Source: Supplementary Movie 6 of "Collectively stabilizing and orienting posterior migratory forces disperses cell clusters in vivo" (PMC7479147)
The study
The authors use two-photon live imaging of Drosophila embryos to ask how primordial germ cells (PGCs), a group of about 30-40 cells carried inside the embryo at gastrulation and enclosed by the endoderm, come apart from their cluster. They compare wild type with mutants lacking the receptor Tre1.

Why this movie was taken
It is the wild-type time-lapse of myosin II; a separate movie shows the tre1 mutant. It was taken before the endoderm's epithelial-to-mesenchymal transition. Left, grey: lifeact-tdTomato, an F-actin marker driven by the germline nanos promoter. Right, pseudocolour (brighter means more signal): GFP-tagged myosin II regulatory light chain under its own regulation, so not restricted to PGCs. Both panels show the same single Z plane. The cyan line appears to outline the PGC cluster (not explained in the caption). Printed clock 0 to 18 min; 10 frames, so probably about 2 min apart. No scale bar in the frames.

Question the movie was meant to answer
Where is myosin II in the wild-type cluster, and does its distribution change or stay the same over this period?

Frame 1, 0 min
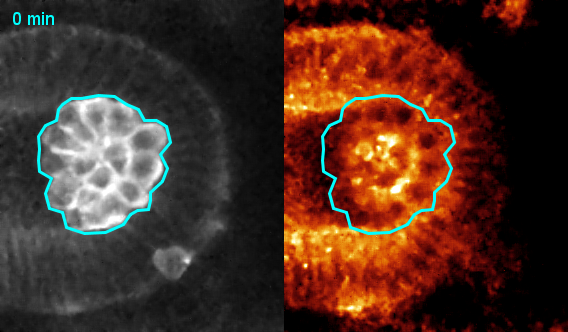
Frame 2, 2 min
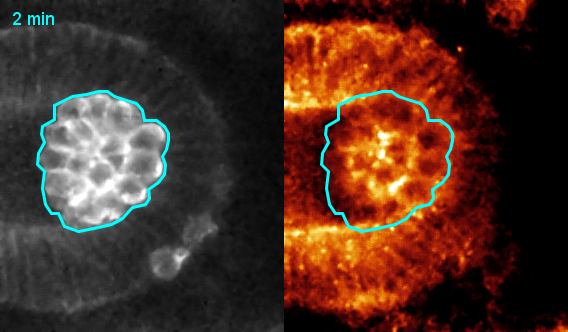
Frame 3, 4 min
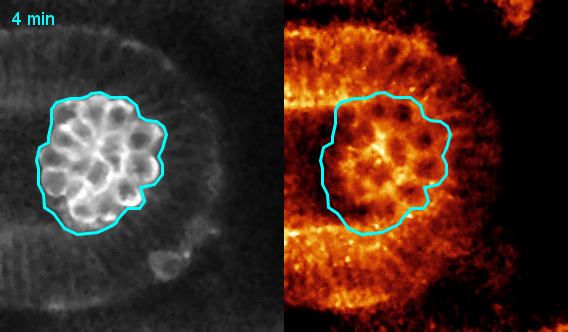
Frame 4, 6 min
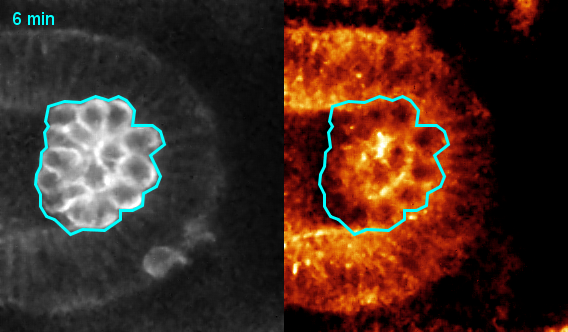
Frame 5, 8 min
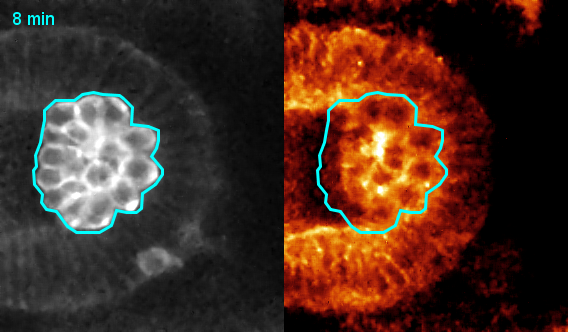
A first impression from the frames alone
One lasting, off-centre myosin site is repeatedly refilled while its assemblies turn over. Frames: strong myosin II lies near the same point throughout. It appears as separate patches (0-2 min), a branched streak (4), an enlarging patch (6-10), a reduced core (12), a renewed core (14) and a shrinking bar or line (16-18). Most other interior foci last only one to three frames. Established: wild-type PGCs form a radial, Tre1-dependent polarized group, and Rho1-driven myosin often assembles in pulses. Inference: several rears may share one contractile node whose position is more stable than its content, like the centre of an epithelial rosette. General inward enrichment is what Tre1 polarity predicts, but a single dominant vertex is not stated in the background. A fixed plane through an uneven interior could give the same picture.

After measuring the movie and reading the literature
Long-lived myosin spot inside germ cell cluster
In one optical slice of one normal fly germ cell cluster, a bright myosin patch stays at nearly the same off-centre spot in 10 of 10 frames over 18 minutes while its outline and brightness change; this is a local view of the stable inward-facing myosin the authors already report, and a single shared hub that is repeatedly refilled is not established.

Drosophila primordial germ cells form a rosette inside the endoderm before they disperse. The receptor Tre1 points each cell's front outward, so myosin-rich rears face the interior. The first reader singled out one off-centre myosin site and proposed a lasting node shared by several cells and repeatedly refilled.

What fails comes first. Repeated refilling is not seen: the signal dips at 4 min, rises once to a plateau at 8-14 min and falls, also when normalised to endoderm. The claimed loss and renewal at 12-14 min is a 2-3% change. The site is not alone: two others last six and eight frames, and one of them is slightly brighter at 0-2 min. Constant membership is not shown either. The actin borders around the site change markedly over the first few frames and become steadier from 8 min, so different contacts passing through the plane are not excluded.

What holds is position. In this one embryo and plane a myosin maximum is linked through 10 of 10 frames and ends within about 2 px of its start, about a third of the cluster radius off-centre. It is the brightest interior point in 8 of 10 frames. Its outline changes: neighbouring frames share 35-67% of the joint area. That is change of form, not proof of molecular exchange. Clipped pixels and fluctuations shared with the rest of the interior contribute.

In the one tre1 movie no such site is found. Tre1 contrast is lower, and noise-degraded wild type loses some track length too; its long-range pattern survives better than that of tre1. In the one other wild-type movie, taken during dispersal, two sites last throughout at 2-min sampling but neither dominates.

The best explanation is that several radially polarised rears meet here in this slice. That several cells supply it, or the same ones throughout, is inference.

The paper uses this movie as Fig. 3e and reports stable cluster-level myosin polarity for at least 18 min, averaged over six clusters in Fig. 3h. Fig. 3a shows rears fanning around an off-centre patch, and Fig. 8 draws rears converging on one point. The reply to reviewers says Supplementary Fig. 4a plots this very cluster; it was not available. The authors could not rule out pulses. A later paper uses central enrichment as a readout of rear proteins, and zebrafish rosettes concentrate myosin at shared centres.

What is left is a small refinement: interior myosin at a few lasting vertices, one dominant for about 14 min in one of two wild-type movies.

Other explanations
(1) A true shared contractile node, stable in place while its myosin is exchanged, as in an epithelial rosette: about 10%. For: stable place with changing outline. Against: no repeated refill; other lasting sites; none dominant in Movie 8. Untested: exchange, cell supply, force, depth.
(2) Slice or depth effect as the whole explanation, with different cells or contacts passing through the plane: about 12%. For: border profile correlations of -0.50 and -0.14 early, 0.15 first to last; shared fluctuation r=0.53, falling lifeact. Against: the myosin position hardly moves and the site/other-interior ratio rises from 1.13 to 1.58, which a uniform focus change would not give. As a contributor to the fluctuations it is likely.
(3) Overlap of cortex at a vertex with no special myosin recruitment: about 6%. For: lifeact is also high (1.12-1.32x). Against: the display-level myosin excess over the cluster mean is larger (1.44-1.73x), but the display scales are not comparable; raw stacks would decide.
(4) Display clipping exaggerates dominance: a contributor, not an exclusive rival; clipped pixels in 9 of 10 frames.

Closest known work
Nearest: PMC7479147 (source, opened). Same movie, stable inward myosin, tre1 contrast, rears converging on a shared point in the model. Left as new: only that, in this one slice, interior myosin sits at a few lasting vertices, one brightest in 8 of 10 frames.
PMC9473612 (opened by passages): same group; at stage 9 rear proteins enrich at the cluster centre under Tre1 and are random in tre1; myosin flows toward the rear in single PGCs. No single-node statement in the passages read.
PMC10820872 (opened by passages): zebrafish lateral line rosettes with RhoA, Rock2a and phospho-myosin at rosette centres; constricted cells keep contact with the centre while their apical membrane expands and contracts. Same: lasting shared centre with changing cell ends; differs: epithelial and apical.
PMC4445457 (search result only): contractile pulses in fly epithelium. Kunwar et al. 2008, cited by the authors for PGC rosettes, was not returned by the search and not opened.

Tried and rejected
First tre1 peak finding was contaminated by bright endoderm at the rim; repeated with stronger erosion. Cluster drift as the cause of tre1 instability: re-registered on lifeact, pattern still lost. Low contrast as the cause: noise-matched WT still keeps its long-range pattern, but track length alone is not decisive; raw tre1 contrast cannot be matched from display frames. Refill at 12-14 min: rejected by mean, maximum, area and endoderm-normalised trace. Constant cell membership: border profile test came out against it in frames 1-4 and in favour from frame 5, without cell identity. Movie 8 unregistered peak list replaced by registered tracking. A check returned no output and is not used. Cannot be run here: 3D stacks, more pre-EMT WT embryos, mosaic myosin, exchange, force.

